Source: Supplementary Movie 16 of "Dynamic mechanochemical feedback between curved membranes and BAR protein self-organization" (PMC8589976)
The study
The authors use a cell-free system, a fluorescent supported lipid bilayer on a stretchable silicone (PDMS) membrane. Slowly stretching and then releasing it pushes excess lipid out of the flat bilayer as tubes or round buds. They then add purified human Amphiphysin 1, a BAR-domain protein that binds curved membranes, and film the lipid structures.

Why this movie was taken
It is a control for the fluorescent label carried by Amphiphysin in most experiments. Here about 0.3 µM non-fluorescent Amphiphysin is used, so the protein itself is not visible. The grey signal should be the bilayer's lipid dye (rhodamine-labelled lipid); the standard mix is DOPC:DOPS:DOPA 3:2:1. Three fields sit side by side, apparently separate examples of membrane tubes on the flat bilayer, which is the grey background. Spinning disk confocal, focused slightly above the bilayer. The printed clock runs from 0 to 350 s, about one frame per second. Scale bar 5 µm. Whether 0 s is the moment of protein injection is not stated.

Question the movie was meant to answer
What happens over time to the shape of lipid tubes when the added Amphiphysin carries no fluorescent label?

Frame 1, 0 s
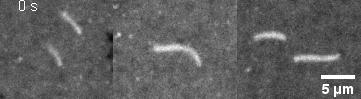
Excess membrane is stored here as lipid tubes on a flat bilayer. When the stretched silicone support is released, its area shrinks, and the nearly incompressible bilayer expels surplus lipid as tubes, which probably stay connected to the flat sheet. Bending stiffness, membrane tension and enclosed liquid set a bare tube's shape. Amphiphysin 1 can change that balance: in work on its close relative amphiphysin 2/BIN1, crescent-shaped BAR dimers bind negatively charged lipids through their curved surface, embed amphipathic helices in one leaflet, and assemble cooperatively into scaffolds around tubes roughly 30 nm wide (PMC4614383). Here DOPS and DOPA supply the negative charge. The protein carries no dye, so only the lipid reports its action, and the test is whether any reshaping occurs without a fluorophore that might alter binding or assembly.

At 0 s the membrane is still in elongated tubes: five across the three fields, about 3 to 8 µm long, straight or gently bent, with fairly even lipid signal along each and no beads, buds or obvious constrictions. The gentle bends suggest flexible tubes without strong axial tension. Their apparent width is broadened by optical blur, so the true diameter cannot be read. Whether Amphiphysin has already bound cannot be judged from this frame.

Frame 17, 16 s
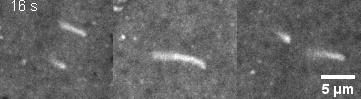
The tubes are behaving as flexible membrane filaments, each held at one end and free in liquid at the other. In all five, the same-side end keeps its place relative to spots on the bilayer, while the rest swings and bends within seconds. The fixed end is probably each tube's neck, where it joins the bilayer. The long middle tube straightens, bends again at 8 s and straightens once more, so nothing is visibly holding it rigid. Thermal motion probably drives the swinging. All free ends trail the same way, which suggests a gentle flow in the chamber.

The upper tube in the third field shrinks in projection from about 5 to 3.5 µm at 5 s, is back near 4.5 µm by 12–14 s and is short again at 16 s. Because this reverses and free ends blur, it fits tilting out of focus, not retraction. No lasting shortening, beading or stiffening has appeared, so any Amphiphysin bound so far has caused no detectable reshaping.

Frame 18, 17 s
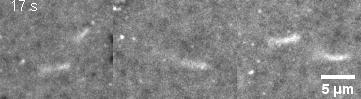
Protein solution is probably being injected now: all five tubes are abruptly repositioned between these two frames. Three tubes, both in the first field and the upper one in the third, swing so their free ends drop from one side of their held ends to the other. The flat bilayer brightens by about a third in the same second, so the focal plane has shifted too. In companion movies of the same system that mark Amphiphysin injection at 15–19 s, the bilayer signal jumps and the tubes are flung round in the same way, so a flow pulse from injection is the best explanation, although this movie carries no injection label.

Nothing yet shows that Amphiphysin has remodelled the tubes. The middle tube's distal part fades to a faint trail, while the upper third-field tube appears longer. Lipid cannot lengthen one tube and erase part of another in a second this easily, so the tubes are probably tilting through the focal slice.

The upper third-field tube now reaches about 1.5–2 µm past its earlier "fixed" end, so that end was probably not the neck itself. Thinning by bound protein could also dim a tube, but the mixed brightness changes argue against it. No clear beads or constrictions appear.

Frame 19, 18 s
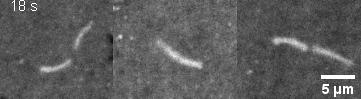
The tubes come back as complete, smooth cylinders, so the fading at 17 s was not membrane loss or protein-driven thinning. The middle tube's faint distal part is again continuous with the rest, about 7.5 µm in all, and the other four also have clear outlines. Lipid could hardly refill a tube so evenly in a second. Spots on the bilayer dim as the tubes sharpen, which favours the focal plane having moved up from the sheet into the tubes, rather than a flow pulse alone as I suggested earlier.

The tubes also keep bending. In the third field the upper tube's near end swings about 2 µm, bringing the two tubes almost end to end. They were already separate, so the small gap is not evidence of scission. This mobility suggests compliant membrane, with no visible sign of a rigid Amphiphysin scaffold. Sparse bound protein could still be present, but there is no beading, rounding or lasting shortening.

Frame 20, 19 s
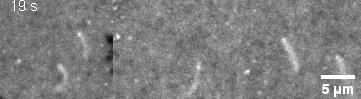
The tubes swing round together, still flexible, with no convincing sign of Amphiphysin remodelling. All five now trail toward the same side of the bilayer. The middle tube turns roughly 90° about one end, which moves only about 0.6 µm, so that end is probably its attachment to the sheet. Such a shared turn within a second favours liquid flow over independent thermal bending or a protein effect. Spots on the bilayer also reappear, so focus is probably back nearer the sheet. My 18 s note was too quick to favour focus over flow; both seem to be acting.

The upper third-field tube keeps its length of about 5 µm while rotating, which argues against general retraction. The other tubes look shorter and fainter, probably because they tilt out of focus or run beyond the visible area. The middle tube's attached end now shows a compact bright spot with a dimmer stretch beyond it. This could be the neck seen steeply or early lipid gathering, and one frame cannot separate them.

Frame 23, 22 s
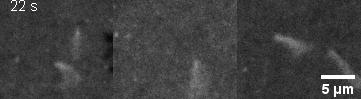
The tubes remain flexible and tethered, their free parts pivoting about one end, with no convincing Amphiphysin remodelling. In the third field both tubes rotate over 19–21 s and the upper one keeps its roughly 5 µm length. At 22 s the upper third-field tube, the middle tube and the lower first-field tube appear as fans, narrow at the held end and wide toward the free end. That is what a hinged filament sweeping during one exposure would give, though defocus probably adds to it. True swelling is unlikely: these tubes were narrow a second earlier. The bilayer and its spots dim together, so focus has probably moved above the sheet, not lost lipid.

The middle tube's bright spot runs smoothly into a rod at 21 s, which favours a steeply viewed neck over the lipid gathering I considered. The upper third-field tube's pivot also weakens my 17 s doubt: its held end probably is near its neck. Any bound protein has not visibly stiffened the tubes.

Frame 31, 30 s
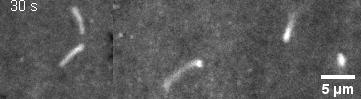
The tubes swing over their attachments, with no lasting change of membrane shape. In the first field the upper tube becomes a compact bright spot at 26 s and the lower one at 27 s. Both then lengthen on the opposite side of the same held ends, reaching about 4 µm by 30 s. The upper third-field tube does the same, a spot at 29 s and a rod again at 30 s. Lipid is unlikely to collapse into a bud and re-extend this fast, so the spots are probably upright tubes seen end-on, with more dye stacked along the line of sight. The near-simultaneous flips point to reversing flow.

This confirms the held ends as pivots, probably necks, and the return of narrow rods at 23 s supports swept motion over swelling at 22 s. The middle tube still curves freely. The lower third-field tube is still a spot at 30 s; tilt is likely, but rounding by Amphiphysin is not excluded until it reopens.

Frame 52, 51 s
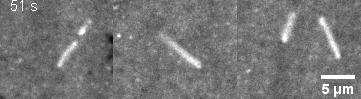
The tubes keep their membrane in long, flexible cylinders, and the one possible rounding event is ruled out. The lower third-field tube, a compact spot at 30 s, reopens to about 3 µm by 34 s and over 6 µm by 37 s, from the same held end. It was therefore probably upright, not a bud made by Amphiphysin. The upper first-field tube repeats this, a bright spot at 48 s and a short rod with a faint extension by 51 s, so it is probably mid-tilt.

The middle tube swings about its neck mostly before 34 s, then turns more gradually, keeping roughly 7 µm when straight. The free parts now trail toward broadly the same side, suggesting steadier flow. Both third-field tubes still kink sharply, at 37 and 40 s, then straighten. A stiff, continuous Amphiphysin scaffold should resist such bends, so any coat is probably sparse or absent. Straightness at 51 s alone is not stiffening, since they were straight before.

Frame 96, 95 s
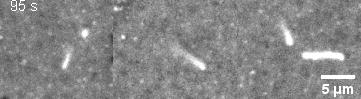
The tubes keep their membrane in flexible cylinders tethered to the sheet, with no lasting Amphiphysin remodelling visible. All five still pivot about their held ends, which move only with the slight drift shared by spots on the bilayer. The lower third-field tube shrinks to about 2 µm at 58 s, arches strongly at 73 s and lies nearly straight at about 6 µm by 95 s, close to its length at 51 s. Tilt explains this better than retraction or a rigid coat. The two first-field tubes form one apparent rod at 88 s but are separate again at 95 s, so they overlapped rather than fused.

The lower third-field tube looks roughly a fifth broader than at 51 s, whereas the upper one, slightly broader around 65 s, is back to its earlier width. Widening could mean extra lipid or swelling, but both tubes already reach the top of the display range, which spreads their edges, so better alignment with the focal slice is likelier. Brightness cannot be compared for the same reason. Sparse, mechanically silent protein remains possible; persistent widening with real shortening would change my view.

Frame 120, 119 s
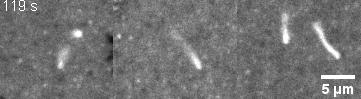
The tubes still hold their lipid in flexible, tethered cylinders, and Amphiphysin has produced no lasting shape change by 119 s. The middle tube contracts in projection to about 2 µm by 107 s, stays short through 115 s and reopens to about 6.5 µm at 119 s from the same held end. Its lipid was therefore probably stored in an upright or steeply tilted tube, not withdrawn into the sheet. Two rounded shapes also reopen: the upper first-field tube to about 3 µm at 111 s, and the upper third-field tube, a spot at 111 s and again at 115–116 s, to over 4 µm.

The lower third-field tube narrows and dims after 103 s but keeps nearly 6 µm, so its 95 s broadening was not persistent swelling. It also bends sharply at 115 s, which argues against a stiff, continuous scaffold. The upper third-field tube has a dim waist at 119 s; a bend through focus is likeliest, but an early constriction is possible if it persists.

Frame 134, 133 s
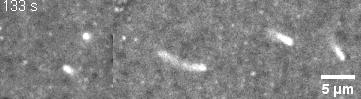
The tubes keep their membrane in flexible, tethered cylinders, and the possible constriction I raised at 119 s does not hold up. The upper third-field tube has lost its waist by 121 s, and from 124 to 131 s it is a continuous, evenly bright rod, so the waist was probably a bend through the focal slice. The middle tube shortens to about 3 µm in projection at 121 s, then reaches over 7 µm along a smooth curve by 133 s, so its length is essentially conserved.

The upper third-field tube also keeps its length, about 5 µm when it lies flat, so its membrane has not begun to draw in. The first-field tubes spend much of the time as spots and reopen to about 3.5 µm, a little less than the 4–5 µm they showed up to about 50 s. Tilt is the likeliest reason, but slight shortening is possible. It would not need Amphiphysin: in companion movies of the same lipid without a curvature-active protein, bare tubes slowly shorten and widen into smooth buds.

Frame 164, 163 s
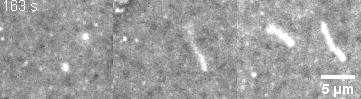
The tubes keep their lipid in flexible, tethered cylinders, and Amphiphysin has not visibly shortened or rounded the three longest by 163 s. The middle tube shrinks to a spot at 148 s, then reopens from the same held end to about 7 µm by 158 s. Its membrane was therefore probably upright, not withdrawn. It looks thinner and fainter at 163 s, but its distal part fades most, so tilt is likelier than thinning by protein. The lower third-field tube lies in focus from 143 s at over 6 µm, and kinks at 153 s, so it remains bendable.

The upper third-field tube is a near-spot at 158 s and reopens to roughly 4.5 µm, having measured about 5 µm at 146 s. In the first field, the lower tube reaches about 3.5 µm at 148 and 156–157 s, and the upper one opens to 3.5 µm or more at 160–162 s between spot-like phases. Both are spots again at 163 s, but such recent reopening means tilted tubes, not stable buds.

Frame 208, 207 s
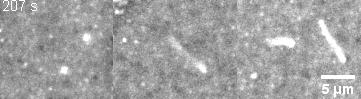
The tubes still keep their membrane as flexible, tethered cylinders, and no sign of lasting shortening or rounding has appeared in the three longest. The upper third-field tube is a compact blob at 185 s but a straight, even rod of nearly 5 µm by 192 s, its early length. The upper first-field tube, a spot at 163 s, reopens to 3–3.5 µm at 170, 172 and 200 s before becoming a spot again, which argues against a stable bud.

The middle tube shortens in projection to about 3 µm at 185 s, then extends to 7–8 µm from the same held end, so its lipid was not lost to the sheet. The lower third-field tube bends sharply near its held end at 200 s and straightens by 207 s at almost 7 µm, still without a continuous stiff coat.

The lower first-field tube reopens to nearly 4 µm at 171, 174 and 184 s, against almost 5 µm before about 50 s, so at most slight shortening remains possible there. If Amphiphysin is bound, it is too sparse to reshape these tubes, or it may not have reached them yet.

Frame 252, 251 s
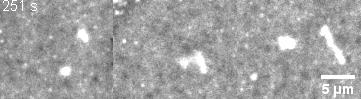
Tube membrane now loses its uniform cylindrical shape, the first change that tilt alone explains poorly, about 215 s after the likely injection. Up to about 228 s the tubes mostly still swing and bend smoothly. The upper third-field tube then becomes uneven: knobbed at 229 s, folded into a hairpin at 230 s and narrow-waisted between two bulges by 240–242 s. The middle tube is a row of about four swellings joined by dimmer stretches from 234 s, and it keeps them while swinging; by 251 s it is sharply angled and lumpy. In the first field the upper tube folds at 243 s and shows two lobes around a narrow waist at 250 s. The lower third-field tube follows: at 244 s it zigzags around a narrow waist, and at 251 s it has an uneven shaft with a knobbed free end. The upper third-field tube, compact at 251 s, was an L of joined lobes at 249–250 s, so it is probably a folded chain.

Amphiphysin has probably reached a density that makes a uniform tube unstable, with protein-rich segments narrowing and displaced lipid and liquid collecting in bulges. Modelling of nanotubes elsewhere shows that patchy protein can bead a tube (PMC7018976). Bends through focus could mimic one bead, but hardly several on four tubes. A tension or osmotic change could also cause pearling, and protein location is invisible here.

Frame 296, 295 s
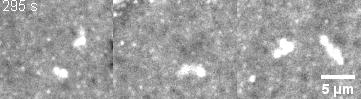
The tubes are no longer smooth cylinders: all five now look lobed or beaded, which strengthens the 251 s reading of genuine remodelling. The middle tube carries a row of about four swellings joined by dimmer necks at 266 and 273 s, and it keeps them while swinging, so bends through focus are an unlikely cause. Motion now seems to hinge at the necks. The lower third-field tube carries a side lobe near its middle or free end from 259 to 273 s, giving a Y, then folds at its end at 278 s and kinks sharply at 288 s; the upper first-field tube also forms a Y at 280 s. Folded-back chains or side outgrowths would both look like this.

Shortening also looks real. The lower third-field tube, which stays in focus, falls from about 7 µm before 240 s to 5.5 µm and does not recover. The middle tube never exceeds about 6 µm against 7–8 µm, and the upper third-field one about 4.5 against 5. Geometrically, pearling can shorten a tube by up to a third without losing lipid or liquid. Bound Amphiphysin probably favours this by imposing curvature, although a tension change remains possible. The middle tube's outermost bead looks separate at 280 and 290 s, but at 291 s a faint curved stretch links it to the rest, so scission is not shown.

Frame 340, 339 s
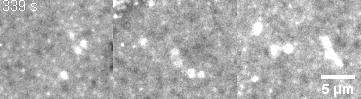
Remodelling now goes beyond pearling: narrow necks are lengthening into thin tethers between compact membrane beads. The middle structure is a well-spaced chain of five or more beads by 320 s, and from 323–325 s it spans nearly 10 µm, against 7–8 µm as a smooth tube. The shortening seen at 295 s was therefore, at least here, a passing stage.

The chain's outermost bead swings about 3–5.5 µm from its neighbour without drifting off for some 20 s, and a faint stretch joins the two at 335–338 s. A tether is therefore far likelier than scission. The upper third-field structure splits into three beads; its end bead moves out to 4–5 µm, with a very faint thread to the others at 321–323 s and again at 336–338 s. Both first-field structures open into groups of up to three beads by 323–324 s. The lower third-field one, often a knobbed rod, separates into lobes at 326–327 and 333–334 s and folds up again, so it too is probably a jointed chain.

Amphiphysin scaffolds probably stabilise the tethers, leaving excess lipid and liquid in beads. Narrow tethers use little lipid per length, allowing elongation. If protein drives this, no fluorophore is needed.

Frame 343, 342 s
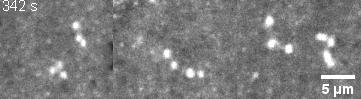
The former tubes now behave as flexible strings of compact membrane beads linked by tethers mostly too thin to resolve. The lower third-field structure again unfolds, showing several lobes by 340–341 s and two bent segments about 2 µm apart at 342 s, as expected for a beaded chain seen folded or in line a moment earlier. Above it, three beads hold together as they swing, with a faint bridge spanning two about 2.5 µm apart, which supports tethering over scission.

The middle chain's inner beads vanish at 340 s and return by 342 s as part of a row of four, with a blurred bead farther out; at 341 s a faint diagonal stretch runs outward from the inner beads. They probably left the focal slice, since severed beads should drift away. The bilayer dims by nearly a third by 342 s, so focus is probably moving up into the chains, which is why beads look crisper. Both first-field structures show three beads.

Amphiphysin probably holds the links as narrow, protein-coated tubes, with excess lipid and liquid in the beads. Reaching this state in all five supports a reaction needing no fluorophore, though some hidden links could already be cut.

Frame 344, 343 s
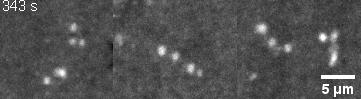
The bead chains keep their internal connections as they swing, which fits membrane beads strung on flexible tethers better than a cluster of cut vesicles. In the upper third-field chain, the end bead moves about 1.6 µm, while the other two stay roughly 2.4 µm apart and the faint bridge between them persists, now bowed to the other side. Slack bending of this kind argues against a rigid rod over the whole link, although a short or incomplete Amphiphysin coat could still keep it narrow. In the lower third-field chain, a faint stretch now runs between the segments that looked separated at 342 s, supporting a hidden connection there too.

The middle chain's inner four beads straighten to about 6.5 µm, but the blurred outermost bead, if it is the same one, goes from about 4.5 to 6.5 µm from its neighbour. A slack tether pulled straight by flow could allow that, but so could scission. Its return would favour the tether.

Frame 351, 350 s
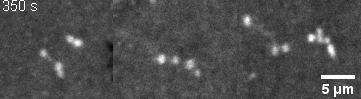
The bead chains end the movie still tethered, and their links are now clearer than before, partly because focus has moved up from the sheet. In the upper third-field chain, a faint, nearly straight thread about 6 µm long joins the end bead to the other two at 350 s, where that gap was only about 2.6 µm at 343 s and about 2 µm at 346 s. Stretching this far within seconds suggests that flow pulled a slack or folded tether taut, though lipid feeding out of the beads could also lengthen it. A similar thread, about 3 µm long, links beads in the lower first-field chain. In the third field, the lower chain bunches up at 346 s and reopens as lobes joined by narrow bridges.

The middle chain's outermost bead stays 5–6 µm from its neighbour from 345 to 347 s, with a faint stretch leading toward it at 345 s, which favours a tether over scission; it then fades from view.

Unlabelled Amphiphysin thus probably converts smooth tubes into beads on narrow, protein-stabilised tethers, so the fluorophore is not required. Companion movies support a protein effect: bare tubes, and tubes given Neutravidin, shorten smoothly into single round buds instead of bead chains. A tension or osmotic contribution in this experiment cannot be excluded.

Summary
Compressing the supported bilayer expels surplus lipid as tubes, each tethered to the sheet at one end, probably by a neck. Amphiphysin's BAR domains can impose a narrow curvature that bare tubes lack; its relative BIN1 assembles on negatively charged membrane into tubes about 30 nm wide (PMC4614383). A sudden swing of all tubes with a focus jump at 17–22 s is probably protein injection, since companion movies that mark injection show the same. Up to about 228 s the five tubes stay mostly smooth and flexible. They swing about their held ends, and apparent collapses (30, 107–115, 148 s) reverse, so they are tilting rather than losing membrane.

From about 230–250 s the tubes lose their even shape: the middle one becomes a row of swellings from 234 s, the upper third-field one narrows between bulges by 240 s, and all five look lobed or beaded by 295 s. Those that can be measured shorten first, the lower third-field tube from about 7 to 5.5 µm. By 320–350 s they are chains of compact beads joined by thin links, some faintly visible from about 321 s and clearest at 350 s. Protein probably accumulates until a uniform tube is unstable, then holds the links narrow while surplus lipid and liquid collect in beads. Protein location and link diameter cannot be seen.

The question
With unlabelled Amphiphysin added, smooth tubes become beads on thin, flexible tethers. Frames at 0 and 119 s show the smooth state, 234–295 s the transition, and 320–350 s the bead chains. The movie answers the descriptive question clearly: reshaping occurs without a fluorophore on the protein, so the label is not required. On cause it needs help from companion movies. Without protein, or with Neutravidin, which is not a curvature-active protein, tubes of the same system shorten and widen over minutes into smooth single buds, with no bead chains seen, so beading is not simple relaxation or an injection effect. Tension or osmotic change within this experiment is still not excluded. Labelled Amphiphysin also turns tubes lumpy and then draws out thin tubes, in one companion movie within about a minute of marked injection, but protein dose and delivery may differ, so whether the label alters speed or extent cannot be judged. Visible links and beads that stay with their chain favour connection over scission, but some unresolved links could be cut.

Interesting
First, roughly 215 s pass between the likely injection and remodelling, which then spreads to all five tubes within about a minute. This could mean a threshold protein density, or simply slow delivery; I am fairly sure of the delay, not its cause. Varying concentration, with a tracer marking arrival, would separate them.

Second, length changes in two steps. Pearling first shortens the tubes, by about a fifth in the lower third-field one, within the one-third limit that geometry allows at constant lipid and volume. The middle structure then spans nearly 10 µm from about 323 s, against 7–8 µm as a tube, as narrow tethers probably draw lipid from the beads. Three-dimensional imaging with lipid-intensity measurements would test this; here most structures reach the top of the display range, so lipid amounts cannot be read.

Third, the links bend, slacken and stretch without clear breakage: the upper third-field end bead sits 4–5 µm out at 323 s, about 2 µm out at 346 s and 6 µm out at 350 s. The coat may be flexible, short or interrupted; I am unsure, since slack bare membrane would look similar. In a companion movie labelled Amphiphysin lies on both thin tubes and compact lumps, so a coat confined to the links should not be assumed. Photobleaching one bead would test lipid continuity, and electron microscopy could show coat coverage and link diameter.

